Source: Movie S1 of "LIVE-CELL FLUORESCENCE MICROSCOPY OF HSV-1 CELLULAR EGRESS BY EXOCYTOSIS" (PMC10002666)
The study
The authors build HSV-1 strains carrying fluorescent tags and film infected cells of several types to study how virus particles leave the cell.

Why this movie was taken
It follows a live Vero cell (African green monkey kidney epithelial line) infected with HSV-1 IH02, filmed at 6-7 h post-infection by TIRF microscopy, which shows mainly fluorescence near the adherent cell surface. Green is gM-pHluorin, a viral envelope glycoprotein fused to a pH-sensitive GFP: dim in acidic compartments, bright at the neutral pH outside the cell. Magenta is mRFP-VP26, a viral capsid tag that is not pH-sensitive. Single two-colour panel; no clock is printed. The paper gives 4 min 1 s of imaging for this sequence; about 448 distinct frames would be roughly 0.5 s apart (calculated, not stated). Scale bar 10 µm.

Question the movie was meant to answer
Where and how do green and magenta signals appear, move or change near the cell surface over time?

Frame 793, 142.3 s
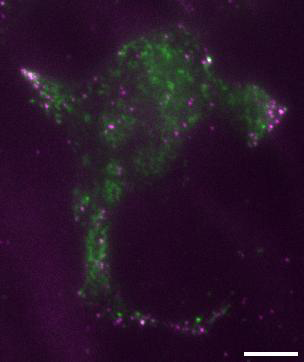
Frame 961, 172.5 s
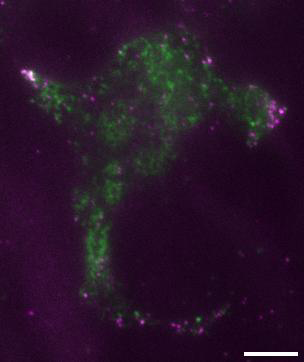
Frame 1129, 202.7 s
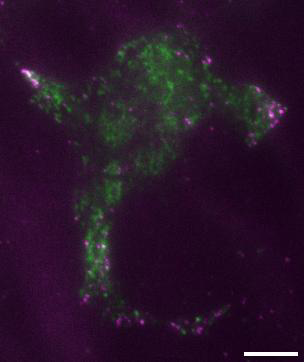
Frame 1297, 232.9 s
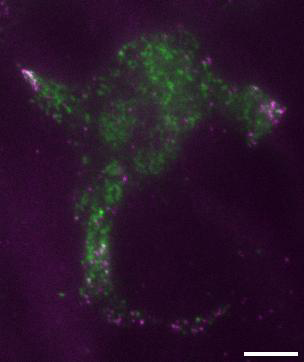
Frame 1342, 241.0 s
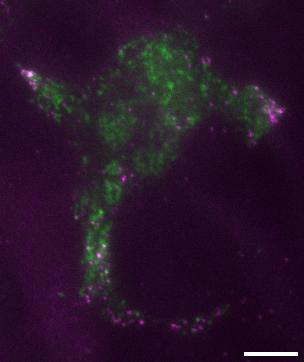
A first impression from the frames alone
Left tip becomes a sharply bounded virion compartment, with capsids arriving before the gM signal. Seen: early on the left protrusion is a broad fan of gM-rich puncta with only passing capsids. VP26-dominated objects fill the tip at about 117-124 s. The same tip becomes intensely dual-positive at about 136-158 s and stays so to the end. The part just behind keeps a gM mesh with few capsids, so the boundary is abrupt. Inference: a VP26-then-gM order across the whole tip fits a delivered cohort of virions in acidic vesicles that fuse tens of seconds later and are held in one small zone. Alternatives: the narrowing tip packs existing gM and capsids together, or it settles closer to the glass. Known: HSV-1 egress can favour particular surface sites. How such a site forms within minutes is the open point.

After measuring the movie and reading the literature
Virus refills cell tip, no capsid-first order shown
In one arm of one herpes-infected cell the tip really does refill with virus over about a minute, but the two viral signals rise together as far as can be measured, the tip had held virus at the start, and virus gathering at such tips is what the source paper already reports.

The first reader saw one arm of an infected Vero cell turn from a fan of gM puncta into a tip packed with virions, capsids first, and proposed a cohort in acidic vesicles that fuses tens of seconds later. The tests that would settle cause (membrane dye, total gM, raw channels, microtubule marker) cannot be run on this file, and the order across the tip came out without measurable lag.

The filling is real, in one tip of one cell. In the most distal 14 pixels VP26 rises about 3.3-fold and gM about 1.5-fold from the trough to 160 s, while cell-body VP26 is flat. The last 6 um goes from 0.42 to 0.69 of the arm's VP26. The right tip does not fill.

Three parts of the description do not hold. The tip region held about as much uncorrected VP26 at the start as after 160 s, with a trough between, so this is a refill, shifted distally. VP26 falls off over about 2 um, and the green gap behind the tip predates the fill. The channels co-vary at zero lag in an analysis that recovers artificial delays. Onset fits put gM 11-14 s later; zero-lag simulation over a bleaching baseline reproduces 11 s uncorrected, but corrected data still show 5-23 s, so a short lag remains possible.

During the fill, displaced tracks go outward 7:1, 8:0 and 6:0 at three thresholds. But the bias was similar before, few tracks cross into the tip, and VP26 lost from the inner arm covers at most half the gain; arrival from deeper in the cell or a change of depth is possible. Abrupt green steps in the tip number 3 before and 3 during or after the fill, of 32 in the field, so there is no burst and no proof that fusion drives the filling. Magenta also jumps at reference virion fusions, so pooled timing cannot exclude brief docking.

The paper already reports particles gathering at protrusions, attributes it to single-particle exocytosis, and shows KIF1A at such tips without infection. Its projection of this movie shows the left tip as a bright patch without marked events. A later paper finds Rab6a at the same kinds of site in uninfected cells. No other movie has both channels in a filling tip. What is left is one minute-scale emptying and refilling, cause untested: a modest case of a known kind.

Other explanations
1. Acidic cohort delivered, then fusing together tens of seconds later (first reader): about 8%. For: magenta-dominated arrivals at 117-124 s; onset fit +11 to 14 s, +5 to 23 s corrected. Against: zero-lag fits, 3 isolated steps and no burst.
2. Narrowing tip packs existing gM and capsids: about 8%, or a contributor. For: VP26 width at d=6-14 falls from 10 to 5-6 px. Against: complete by 60-80 s, before the fill; R rises far more than G.
3. Tip moves closer to the glass, or particles enter the evanescent field from above: about 15%, or a contributor. For: zero-lag co-variation; 13-15 tracks start within the tip; inner-arm loss covers at most half the gain. Against simple settling: R rises 3.3x and G 1.5x. No membrane channel exists to settle it.
4. Display or codec artefact: about 4%. Saturation and blocky chroma may inflate zero-lag correlation, but the fill is visible in both channels and absent at the right tip.

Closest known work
PMC10883806 (J Virol 2024, journal version of the source; passages read) is nearest: same movie, same claim of gradual single-particle accumulation at preferential sites; no time course of one tip in the passages read. PMC11406995 (J Virol 2024; passages read): HSV-1 and Rab6a gather at adherent corners and cell extensions, Rab6a also in uninfected cells; no tip-filling kinetics in the passages read. PMC4959669 (mBio 2016, PRV; only the search extract, a check, not opened): TIRF classes of viral exocytosis. Mingo et al., the source's ref 22 for clusters in Vero cells, was searched for and not found, so not read. Left as new: one emptying and refilling of one tip on a minute scale.

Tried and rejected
Bleach correction from 13 off-cell particles (R to 0.37, G to 0.25 of start at 240 s) over-corrects the cell: flat inner-arm G appears to double, 108k to 206k, so corrected gains were not trusted. A loose step detector gave 120 hits, many of them moving objects; replaced by a one-frame-step-and-hold rule with 32. Onset fits rejected as proof of order because of the zero-lag simulation. 'Distal relocation within the arm' was in the first draft as the novel case; the signal budget covers at most half, so it was dropped. Right tip does not fill: R 20 falling to 9. The first draft also miscounted one tip step; the count is 3 before and 3 during or after.

